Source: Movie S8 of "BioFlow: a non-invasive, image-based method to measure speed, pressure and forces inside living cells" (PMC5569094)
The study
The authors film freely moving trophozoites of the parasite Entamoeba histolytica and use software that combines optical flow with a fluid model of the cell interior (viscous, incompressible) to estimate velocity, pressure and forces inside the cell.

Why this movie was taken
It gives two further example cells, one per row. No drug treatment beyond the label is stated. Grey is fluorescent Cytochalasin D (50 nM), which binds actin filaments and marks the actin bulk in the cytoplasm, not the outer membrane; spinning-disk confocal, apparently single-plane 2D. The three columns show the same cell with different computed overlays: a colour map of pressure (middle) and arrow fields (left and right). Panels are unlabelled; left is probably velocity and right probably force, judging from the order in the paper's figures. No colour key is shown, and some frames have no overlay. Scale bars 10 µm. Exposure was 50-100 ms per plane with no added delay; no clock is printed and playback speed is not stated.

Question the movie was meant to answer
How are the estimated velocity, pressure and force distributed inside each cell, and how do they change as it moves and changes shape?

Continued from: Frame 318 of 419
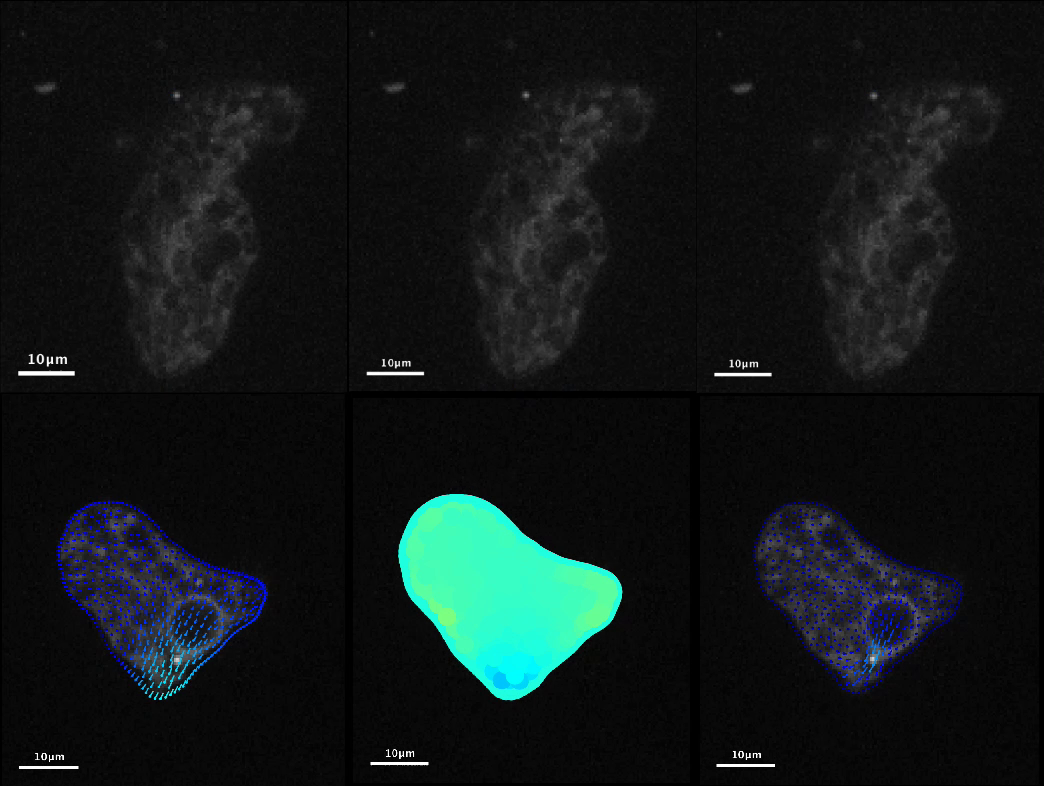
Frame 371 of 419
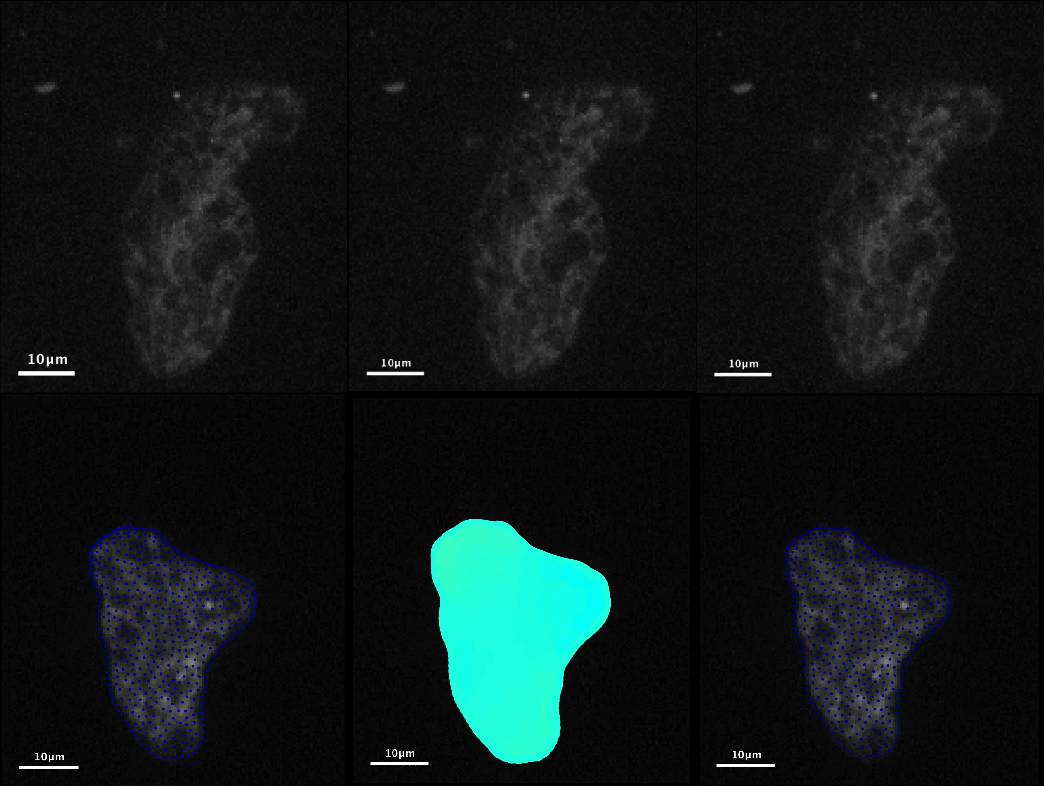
The lower cell completes its turn: the flank outlet becomes the main front, while the broad former front and old rear knob become two pressurised ends. The new lobe advances by roughly 11 µm, about two-thirds of it in the first thirty frames. Its tip is already moving before pressure rises strongly at both older ends, apart from one brief early flicker. Velocity and probable force then peak together, the lobe advances fastest just after that peak, and pressure in the broad end stays high as flow begins to drop. This again fits tip yielding first and wider cortical contraction following, though pressure is computed from flow. The broad end withdraws by about 6 µm, the knob by only about 2 µm, and the late stream runs mainly from the broad end, its probable main source.

The probable vacuole rides into the lobe, with flow passing beside it, then shrinks in view and loses its clear rim over the last fifteen frames or so; it may have deformed, emptied or left the focal plane. The lobe creeps further as flow fades and pressure flattens.

The upper cell's image stays unchanged, a held last frame, so it says nothing about whether that cell is resting.

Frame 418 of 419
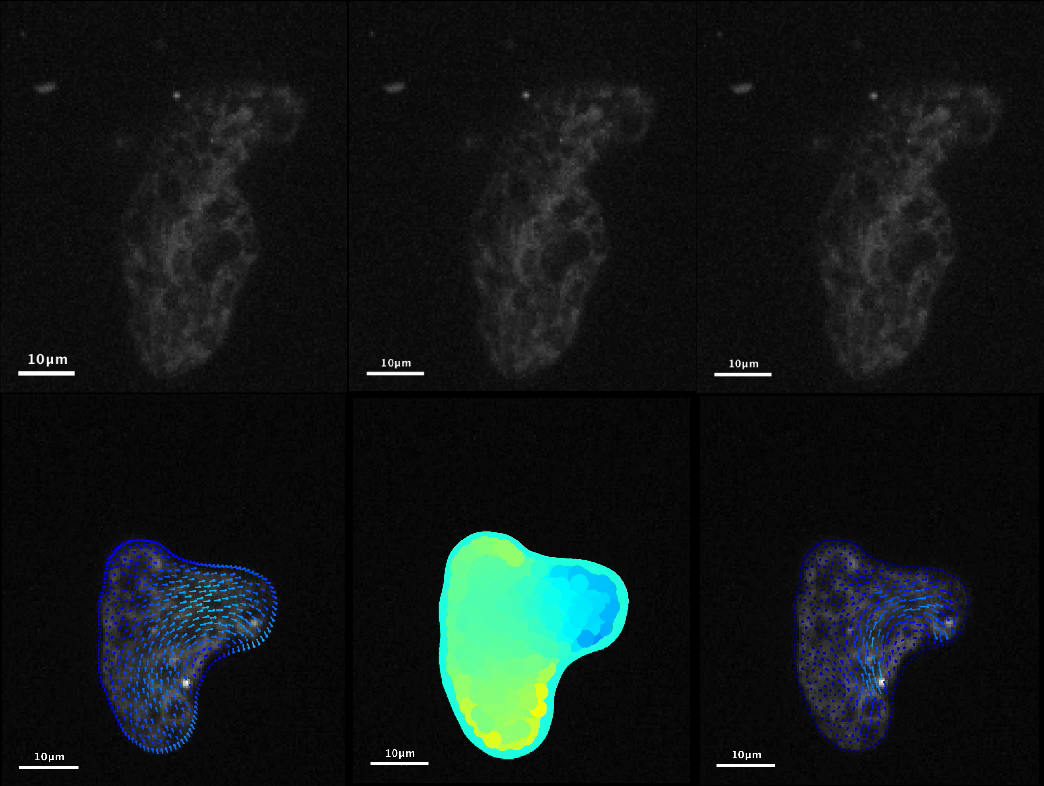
The lower cell rests for much of this interval, holding its three-lobed shape with nearly flat pressure, then fires a pulse through its old rear knob, the end that began the movie as the vacuole-bearing front. Having just built a long lobe elsewhere, it does not reuse that outlet: the new lobe becomes the main pressurised end, so polarity switches between existing ends instead of persisting. The knob had crept forward by about 1 µm during the early part of the rest. Its tip then moves first, with low pressure confined there and only a mild rise behind. The low-pressure zone spreads through the knob as it widens into a lobe, and pressure climbs in both other ends, most in the longer one just built. This again fits front yielding before wider contraction, though the slight rise behind could equally be the trigger.

Cytoplasm from the longer end curves around the concave flank, where the probable force concentrates between bright actin spots. The spot in the reopened lobe, if it is the same one throughout, travels about 8 µm while the tip gains only about 3 µm, so the interior streams faster than the front advances. The shortest end, the former broad front, withdraws by about 2 µm. The upper cell's image remains held.

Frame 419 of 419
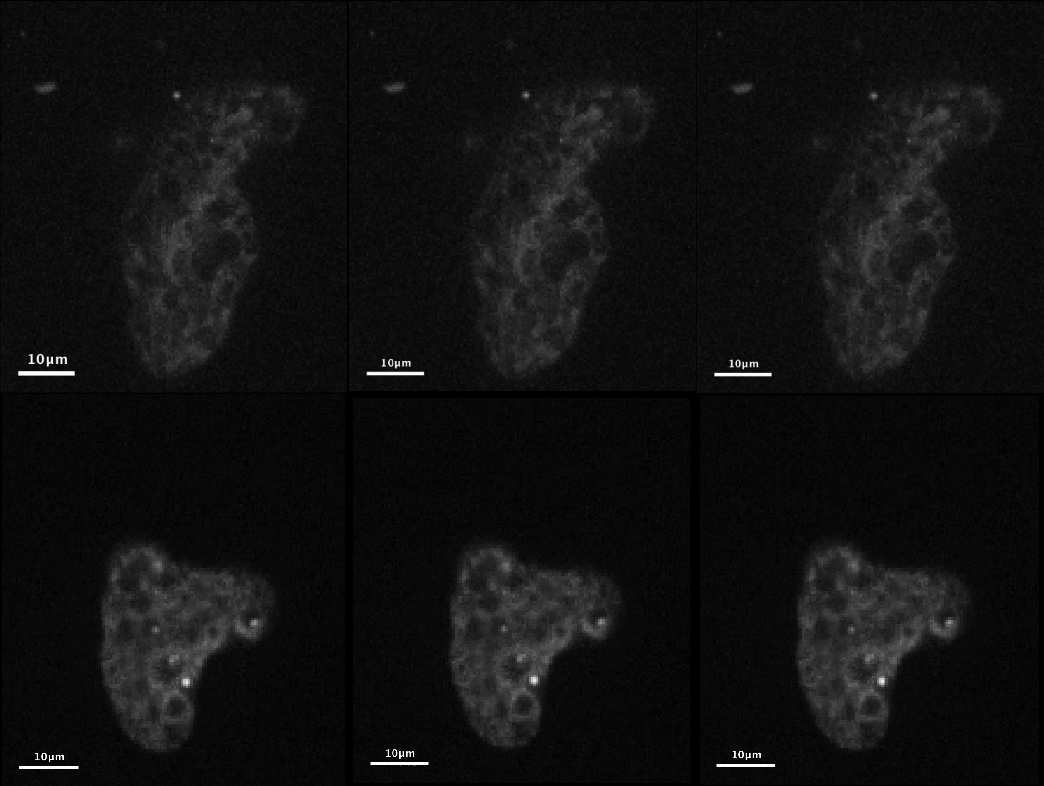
Neither cell visibly moves in this last step. The lower cell's lobe tip and bright actin spots stay where they were, so the pulse was probably cut off by the end of the recording rather than finished. Its overlays are now absent, which does not mean that flow or pressure fell to zero.

The bare Cytochalasin D signal shows that the lower cell, like the upper one, is packed with actin-poor compartments, probably vacuoles. One in the longer end has a complete actin rim beside the bright flank spot. In the lobe, the other spot sits on a thick actin crescent around a small dark compartment, while the outermost tip is dimmer. A dim tip fits recently entered, actin-poor cytoplasm, as in a bleb, but a thinner edge would look similar. Because the spots are such strong tracking features, the force concentrated between them may partly reflect image contrast, so I would now read that peak more cautiously.

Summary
*Entamoeba* trophozoites probably move by contracting an actin-myosin cortex that pressurises fluid cytoplasm, which then flows into weakly resisting outlets. No clock is printed, so times are frame numbers.

The lower cell crawled in pulses. Cytoplasm streamed into its vacuole-bearing lobe (1-106), then into a new flank lobe (106-132), while both older ends withdrew (132-185). After a rest it opened another bulge (185-238), rested polarised (around 291), and sent a lobe out beside the vacuole (291-371). After a further rest it switched again: its old rear knob reopened as the front and the lobe just built became the main pressurised end (402-418).

The upper cell alternated between opposing outlets. It surged into a broad front (106-132), reversed (by 185) while its inner corner extended (to 205), surged back (by 238), drew that corner into a hook, then streamed the opposite way (by 291). From 318 its image was held.

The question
The movie answers this partly. Pressure differences run along the cell: high in withdrawing ends, low in advancing lobes, and nearly flat at rest (lower cell, 132 against 291). Velocity peaks in the stream and the growing lobe (132, 318). Probable force is more localised, along the central stream (upper cell, 132) or around a bright actin spot (lower cell, 318), and in the strongest surges it peaks with velocity (upper cell, 120; lower cell, 334). Gradients rise, fade and reverse with each pulse. Tip motion often precedes strong rear pressure, but in the flank turn at 106-132 the rear was already streaming first.

Single-frame changes are unreliable: estimates flicker between neighbouring frames (185, 316-318), and in the upper cell's two surges most of the front's advance came after the estimated velocity peak. Without a colour key or column labels, magnitudes and the identity of the arrow fields stay uncertain. Pressure is computed from flow, so the movie cannot show independently that pressure drives it.

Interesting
1. A cell end can switch roles. The lower cell's vacuole-bearing front became a rear knob and then a front again, so polarity may depend on local, reversible cortical strength. The switch is clear from the outlines; confidence in the cause is moderate. Cortex and membrane markers, with local laser weakening of the cortex, could test whether yielding at the tip suffices or rear contraction must come first.

2. The large vacuole moved relative to the rear cortex (238-291), entered the new lobe, then shrank in view and lost its outline by 371. Large compartments may ride the stream and also obstruct it. The movement is fairly certain; its mechanical effect is a guess. Fast 3D imaging with a fluid-phase dextran could separate deformation or emptying from leaving the focal plane.

3. Bright actin spots lie beside actin-poor compartments and near force peaks (318, 419). They could be actin assembling on vesicles, Cytochalasin-induced aggregates, or strong tracking features that bias the estimate. Confidence in any one is low. Repeating the analysis with the spots masked, tracking inert beads, and using another actin label would help.

